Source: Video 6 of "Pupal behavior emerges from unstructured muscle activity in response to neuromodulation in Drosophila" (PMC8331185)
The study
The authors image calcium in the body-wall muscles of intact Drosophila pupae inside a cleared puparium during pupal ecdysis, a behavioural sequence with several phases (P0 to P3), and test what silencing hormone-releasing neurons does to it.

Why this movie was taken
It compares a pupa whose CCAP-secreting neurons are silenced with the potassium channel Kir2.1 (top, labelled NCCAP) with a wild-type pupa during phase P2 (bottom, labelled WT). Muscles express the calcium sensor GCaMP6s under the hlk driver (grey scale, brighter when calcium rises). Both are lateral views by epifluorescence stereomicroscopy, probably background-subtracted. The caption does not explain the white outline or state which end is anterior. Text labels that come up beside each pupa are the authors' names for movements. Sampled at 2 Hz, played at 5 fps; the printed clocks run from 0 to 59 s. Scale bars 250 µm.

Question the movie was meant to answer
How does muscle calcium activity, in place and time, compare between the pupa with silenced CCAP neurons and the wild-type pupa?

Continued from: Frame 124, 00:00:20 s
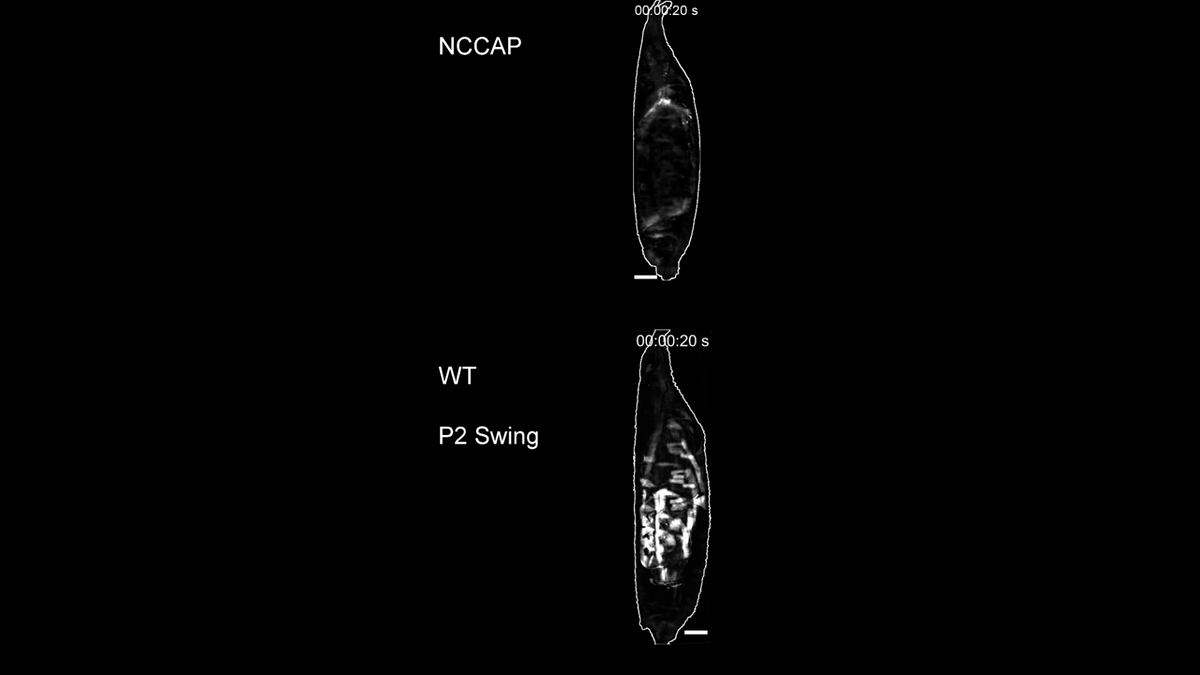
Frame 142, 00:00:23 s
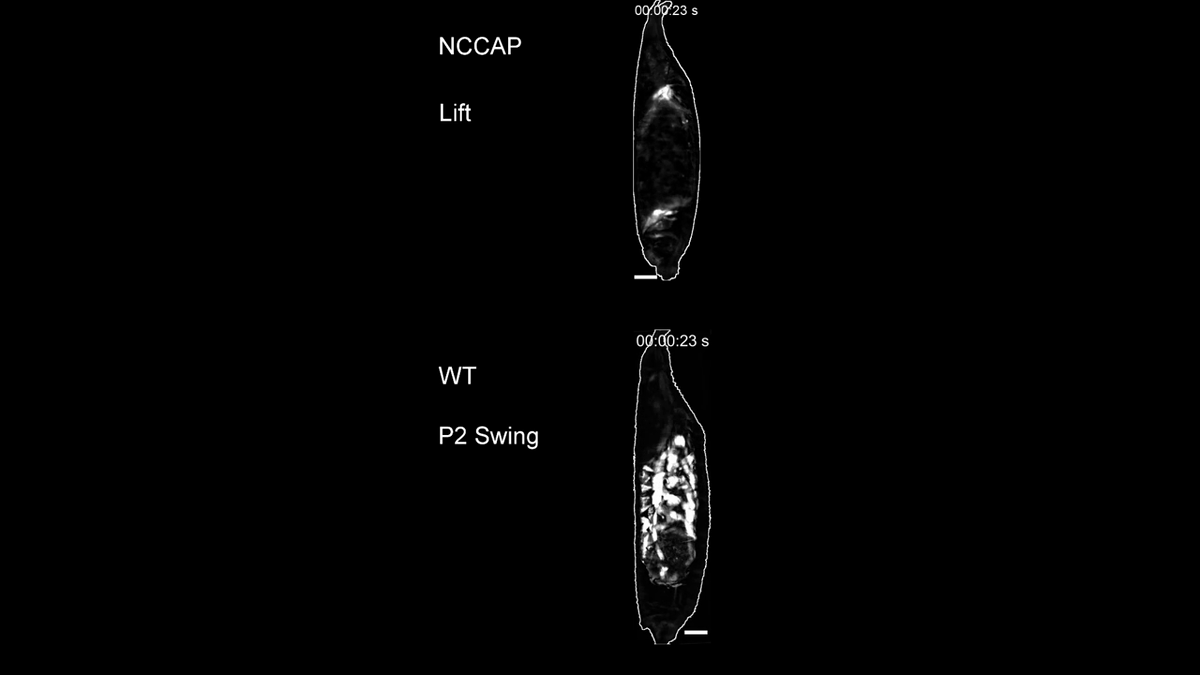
The wild-type pupa carries its second swing toward the pointed end, recruiting and releasing muscles at the same time. Lengthwise fibres join the central column in roughly two more segments, while crosswise fibres ahead bunch from separate bars into compact clumps and the segments draw together. A small group nearest the pointed end gains calcium by about 21 s, before the segments between, so early drive there precedes the wave, as in the first swing. From about 22 s the segment nearest the blunt end loses calcium in its crosswise fibres and along one margin and rounds out, while the opposite flank stays active longer. This uneven release again suggests separately controlled muscle sets.

The silenced pupa is active near both ends of its body, in what the authors call a Lift, with the middle quiet. The pointed-end group has stayed on since the rolling contraction ended there and now strengthens and condenses; the blunt-end group is newly recruited at about 22.5 s. Lifting is normal before P2 (PMC5720592), and the authors' wild-type Lift likewise begins with a bright pointed-end group and rising blunt-end activity. The silenced pupa is therefore probably still making pre-P2 movements, not inventing a new pattern.

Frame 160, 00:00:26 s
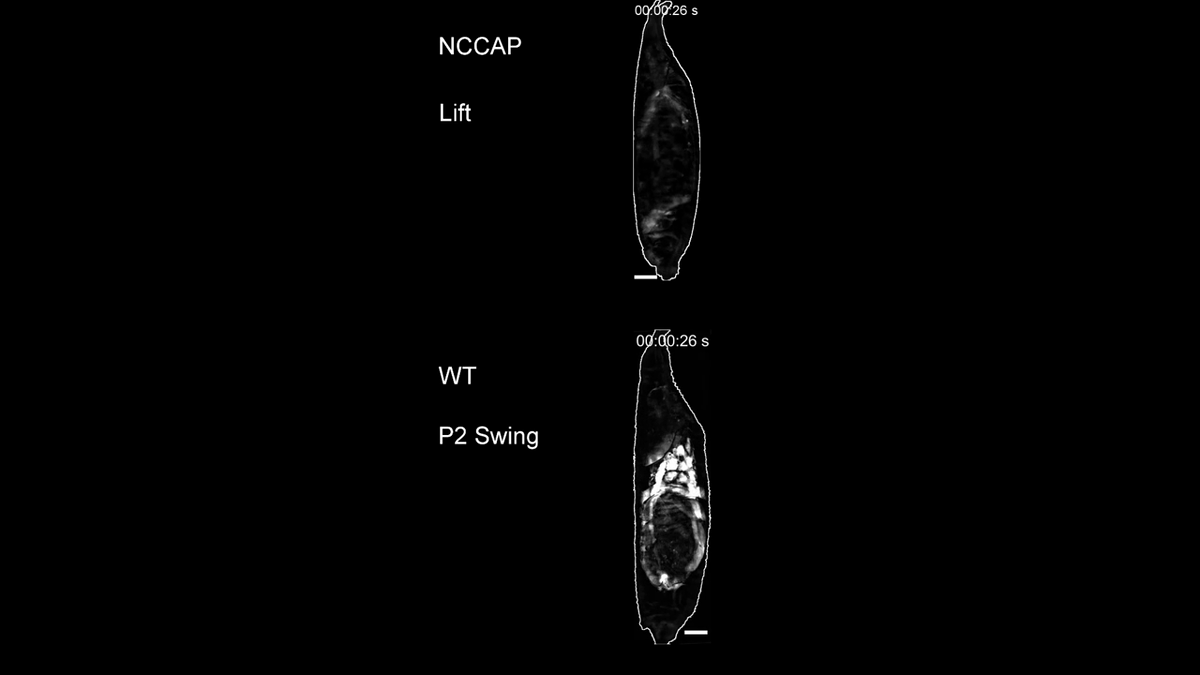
The wild-type pupa brings its second swing to the pointed-end segments, where motor drive now holds crosswise and lengthwise fibres in a compact, shortened block. The contraction also pulls the front of the body away from the pointed end of the case: a faint arc ahead of the abdomen, probably the body's leading surface, retreats by nearly 0.2 mm between about 23 and 27 s. Crosswise fibres in the segments behind lose calcium one level after another toward the pointed end, and those segments open into a large rounded chamber, probably stretched by the block and filled by displaced fluid. The dense flank set that joined late dims or turns out of view by about 25 s. As the opposite margin bows outward, its blunt-end stretch brightens again by 26 s, about 9 s after the swing began. The first swing showed similar late margin activity at about the same phase, so it is probably a recurring part of the swing, though bending may still expose these fibres.

The silenced pupa ends its Lift: the two end groups fade together over about 2 s without recruiting a wave between them; only one faint lengthwise fibre in mid-body brightens at about 25 s. Its front end stays in place.

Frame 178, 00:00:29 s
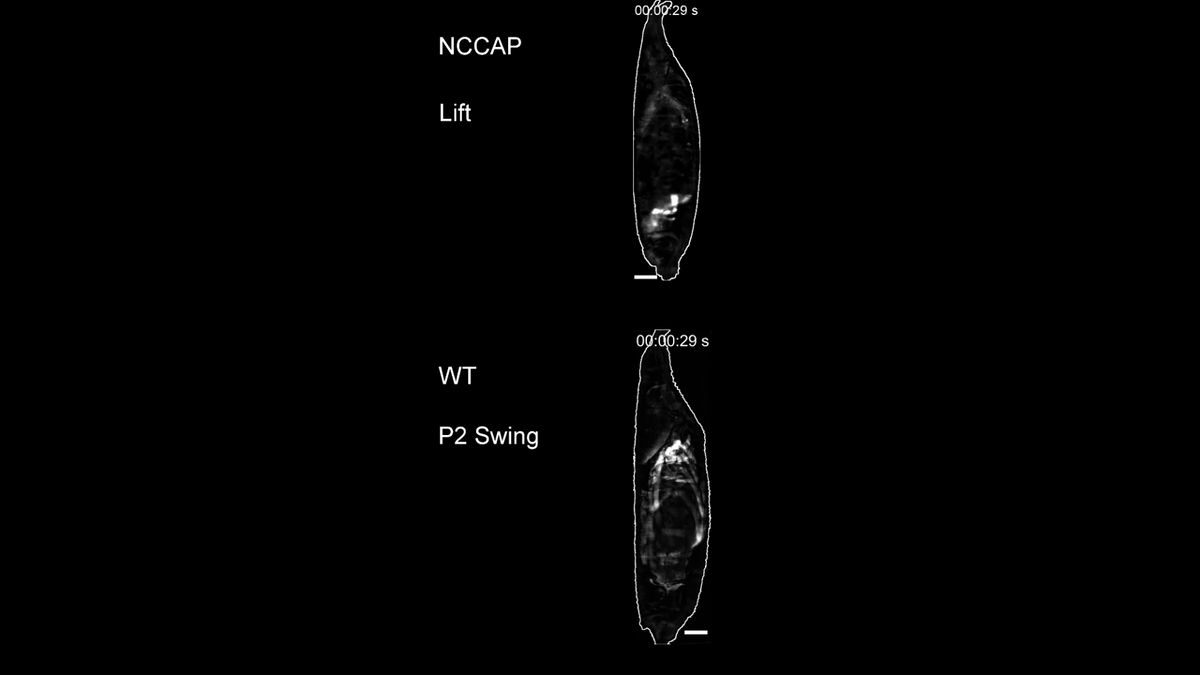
The wild-type pupa is ending its second swing: motor drive leaves the pointed-end block level by level, and its crosswise fibres dim and separate into bars until mainly the group nearest the pointed end stays active. Meanwhile, lengthwise fibres near the blunt end gain calcium along both margins, peaking at about 27–28 s before fading to a short stretch on the bowed side. The first swing's late activity was mostly one-sided, so participation varies. Because both margins brighten together, bending one side into view is a less likely explanation; this may be an active return stroke, or muscles of the far side contracting for the opposite swing. Thin crosswise bars also appear faintly in the relaxed segments, without starting a new wave. The front of the body begins to ease back toward the pointed end as the block relaxes.

The silenced pupa stays nearly quiet until about 28.5 s, then sharply recruits a crosswise row of short fibres near the blunt end, beginning another Lift. The pointed-end group, quiet since the first Lift ended, does not rise with it so far.

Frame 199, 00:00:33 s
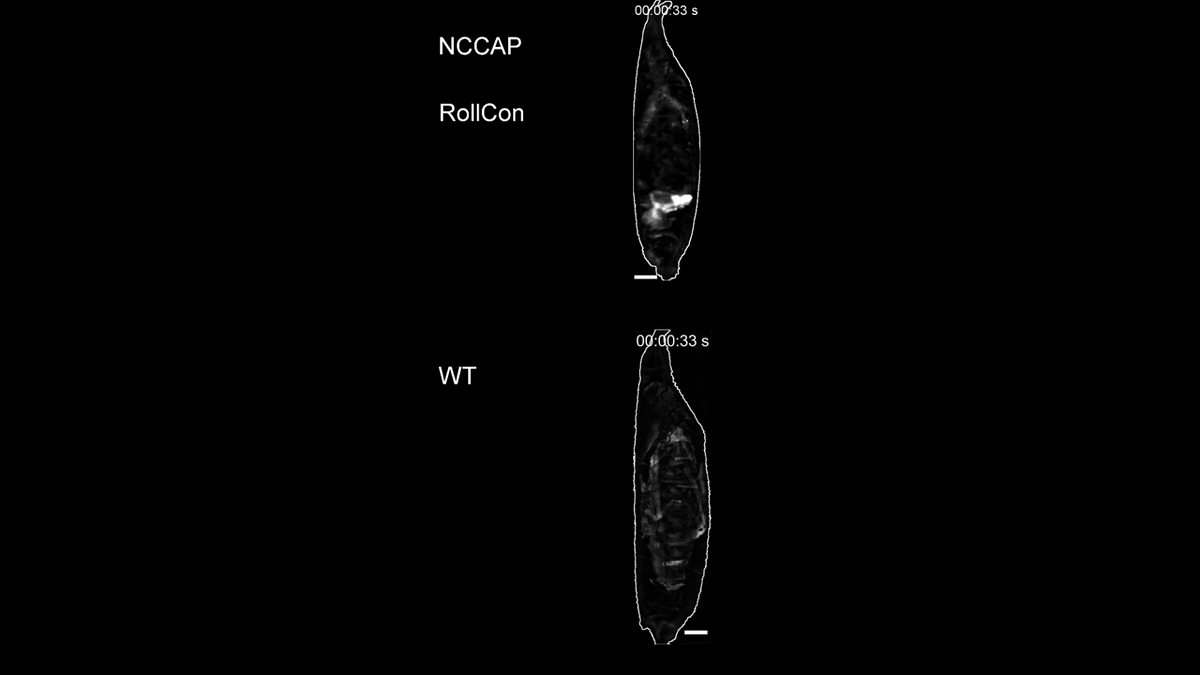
The wild-type pupa relaxes out of its second swing: the group nearest the pointed end and both margins lose calcium over about 3 s, and the segments spread apart as the label ends. One set of short crosswise fibres near the blunt end instead brightens at about 30 s, then fades without recruiting neighbours. The same happened at about 12 s, so this local pulse arrives 12–13 s into both swings. It is probably a closing step of the motor program, not a failed new wave.

The silenced pupa keeps driving its blunt-end muscles, whose row of short fibres thickens and draws together into a compact band by about 31 s. The pointed-end group never joins. It took part in the first Lift after a rolling contraction had ended there, so its activity then was perhaps the tail of that wave. By 33 s, faint calcium appears in fibres just beyond the band, toward the pointed end, as the authors switch to RollCon. This Lift thus seems to run directly into a rolling contraction, the order also seen in the authors' wild-type P1 bouts, though no wave is travelling yet.

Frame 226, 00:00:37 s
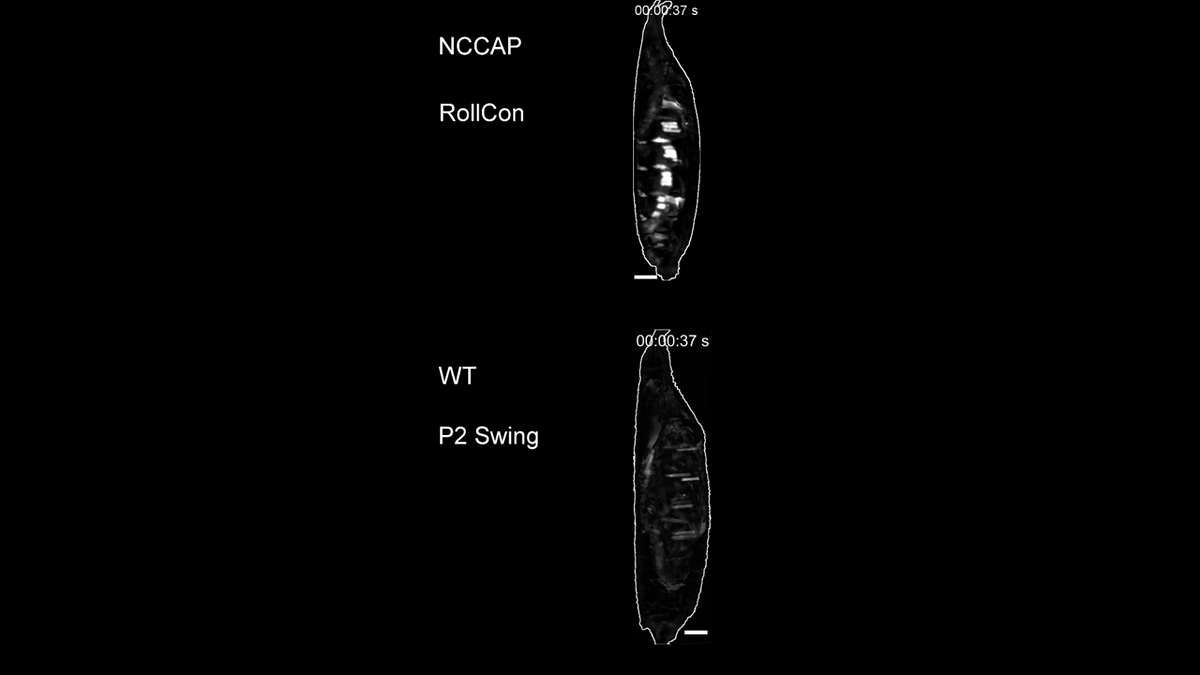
The silenced pupa turns its Lift into a second rolling contraction. As the blunt-end row briefly weakens, side-spanning fibres, probably lateral transverse muscles, light up beside it at about 34 s. Motor drive then recruits four more levels toward the pointed end, roughly one per second or faster. Each set starts as faint long bars, gains calcium and shortens into stubs before or while the next brightens. Small patches at the opposite margin follow in several segments. Earlier levels stay active, so five are active by 37 s, with no clear trailing edge yet. This repeated, ordered wave strengthens the view that propagation survives CCAP-neuron silencing.

The wild-type pupa begins a third swing about 19 s after the second, so its rhythm is fairly regular. One thin side-spanning fibre brightens first, in the half nearer the pointed end, then several levels toward the blunt end join within about a second, so the starting level varies. These fibres remain long and dim: the wild-type program opens with weak, widespread recruitment, whereas the silenced pupa activates the apparently similar sets strongly in sequence.

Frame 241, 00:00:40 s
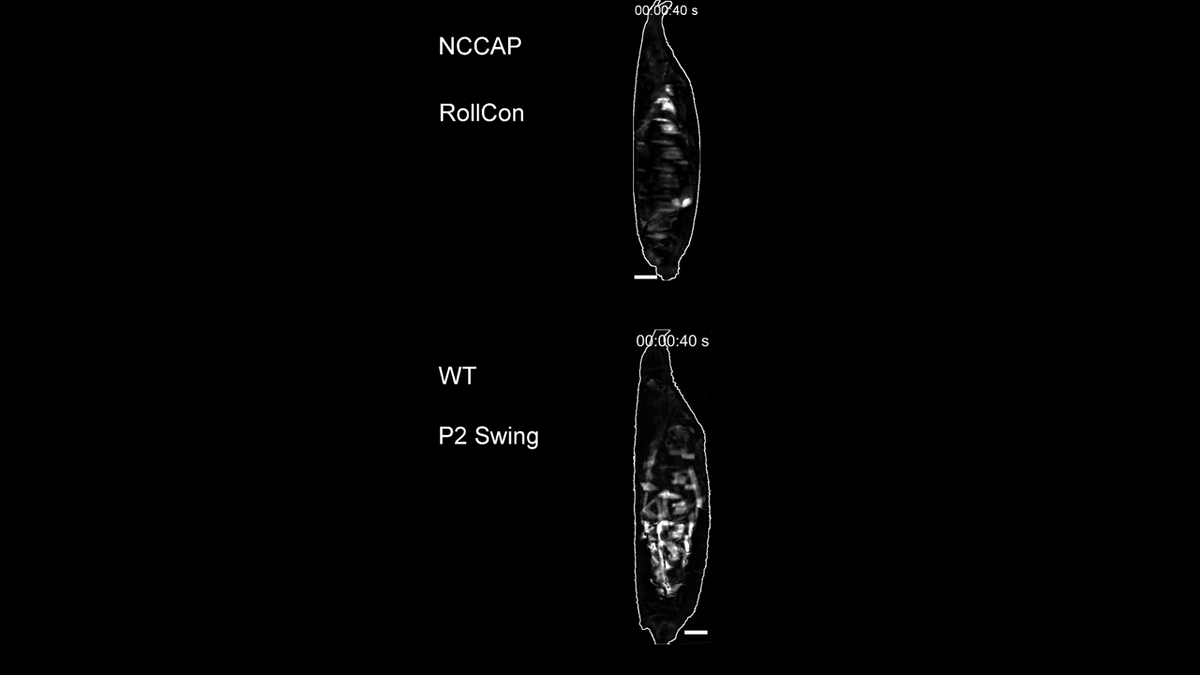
The wild-type pupa turns its weak, widespread activation into the third swing's contracted block. Side-spanning fibres strengthen and, by about 39 s, bunch in the two levels nearest the blunt end. Lengthwise fibres join there within about another second, in the centre and along both margins, and recruitment then spreads along the margins into the next segments toward the pointed end. Fibres farther ahead are drawn toward the block, so shortening is real. The first faint fibre lay elsewhere, yet the strong wave again starts near the blunt end. Early recruitment therefore probably prepares the segments, while a separate, stronger drive to the lengthwise fibres sets direction.

The silenced pupa completes its second rolling contraction. A trailing edge now appears: side-spanning sets lose calcium from the blunt end forward and lengthen back into dim bars, leaving only the levels nearest the pointed end active. Ordered release thus also persists without CCAP-neuron output. A compact pair of fibres at one margin near the blunt end activates at about 38 s and outlasts the wave locally; no lengthwise block forms.

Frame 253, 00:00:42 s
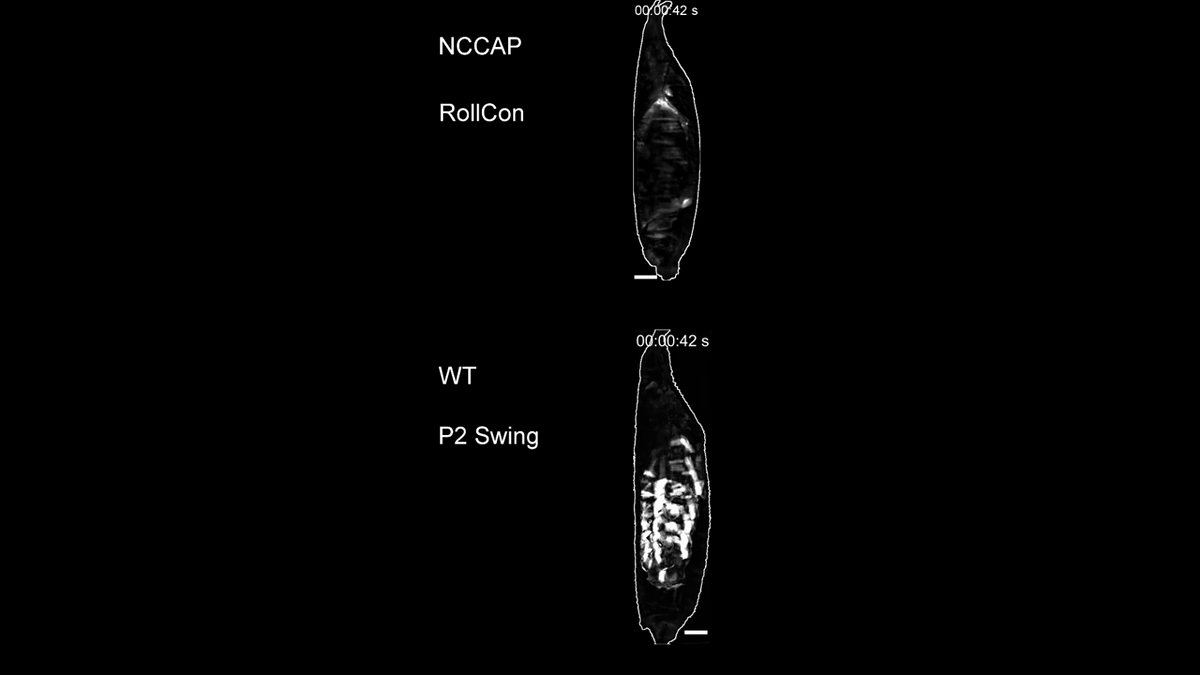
The wild-type pupa pushes its third swing from block-building into propagation. Motor drive fills the central lengthwise column one segment farther toward the pointed end within about a second, and by 42 s a faint strip appears in the segment beyond. One margin gains calcium well ahead of this column, so the lengthwise sets do not advance in lockstep. At about 41 s a dense set along the opposite flank brightens sharply as that flank bulges toward the case, repeating the second swing. The blunt-end column straightens at the same moment, so the body is bending or turning, and exposure may add to recruitment. Crosswise fibres nearest the blunt end dim while neighbouring lengthwise fibres stay active, beginning an uneven trailing edge.

The silenced pupa lets its rolling contraction run out: the middle levels fade, and the group near the pointed end draws into an arch across the body, then dims. The marginal pair also declines. Its wave reaches the end without recruiting the lengthwise columns that dominate the wild-type swing.

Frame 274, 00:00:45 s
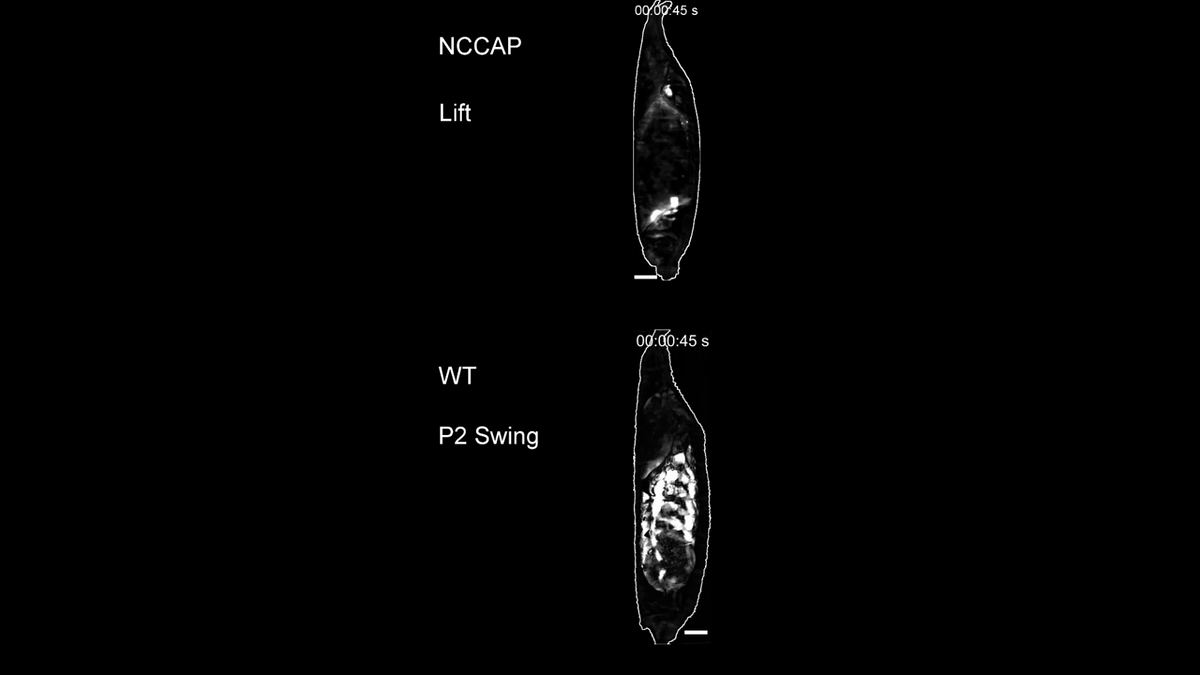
The wild-type pupa carries its third swing into the segments nearer the pointed end while releasing those behind. By about 43 s the central lengthwise column gains calcium one segment farther on. Crosswise fibres there then bunch from separate bars into a compact mass, and the group nearest the pointed end is drawn toward it, so the front is shortening. The leading surface of the body is again being pulled back from the pointed end of the case, as in the second swing. From about 44 s the segment nearest the blunt end opens into a rounded chamber, probably filled by displaced fluid. One margin there dims while the opposite flank and a central strip stay active. All three swings now share this moving block and uneven release.

The silenced pupa's rolling contraction ends and a third Lift follows. A compact group near the pointed end brightens by about 43 s while the arch beside it fades; about 2 s later the blunt-end row is sharply recruited, with the middle quiet. The first Lift also followed a rolling contraction and included the pointed-end group; the second followed another Lift and did not. That group's activity therefore probably belongs to the end of the rolling wave, which overlaps the start of the next Lift, as it also does in the authors' wild-type P1 bout.

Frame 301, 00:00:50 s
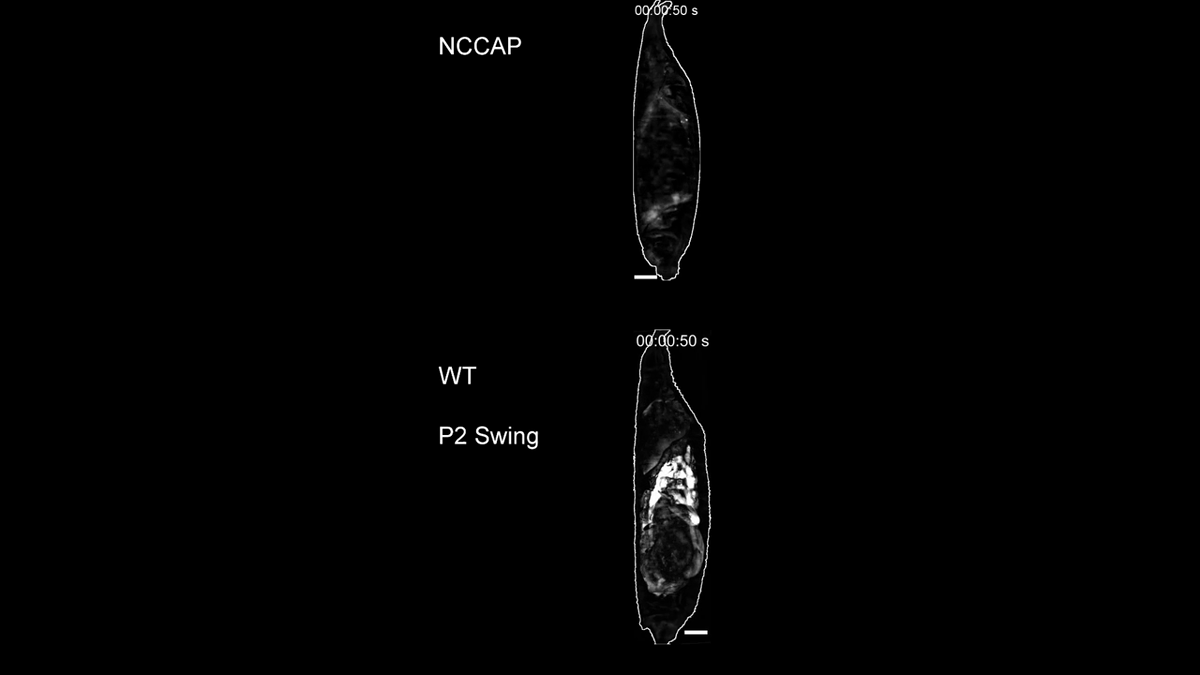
The wild-type pupa brings its third swing to the pointed-end segments, where motor drive holds several levels in a compact block and releases those behind it. The held block draws the front of the body back by about 0.2 mm from its position at 40 s, leaving more empty space at the pointed end of the case than either earlier swing did. Crosswise fibres lose calcium one level after another from the blunt-end side, and the relaxed chamber widens to include the next segment, probably as the block pulls on it and displaced fluid fills it. The dense flank set fades or turns out of view by about 48 s, while the opposite margin bows outward. Lengthwise fibres on that margin brighten beside the chamber at about 47 s, then dim. This resembles the earlier late margin activity, some 10 s into the swing, but it is brief and bending could expose these fibres.

The silenced pupa ends its third Lift without recruiting the middle segments. Its pointed-end group, which activated first, also fades first, before the blunt-end row weakens from about 47–48 s. This staggered course fits a rolling wave ending at one end while a Lift runs at the other. Unlike the second Lift, this one has not led into a rolling contraction on the visible side by 50 s, and its body front stays in place.

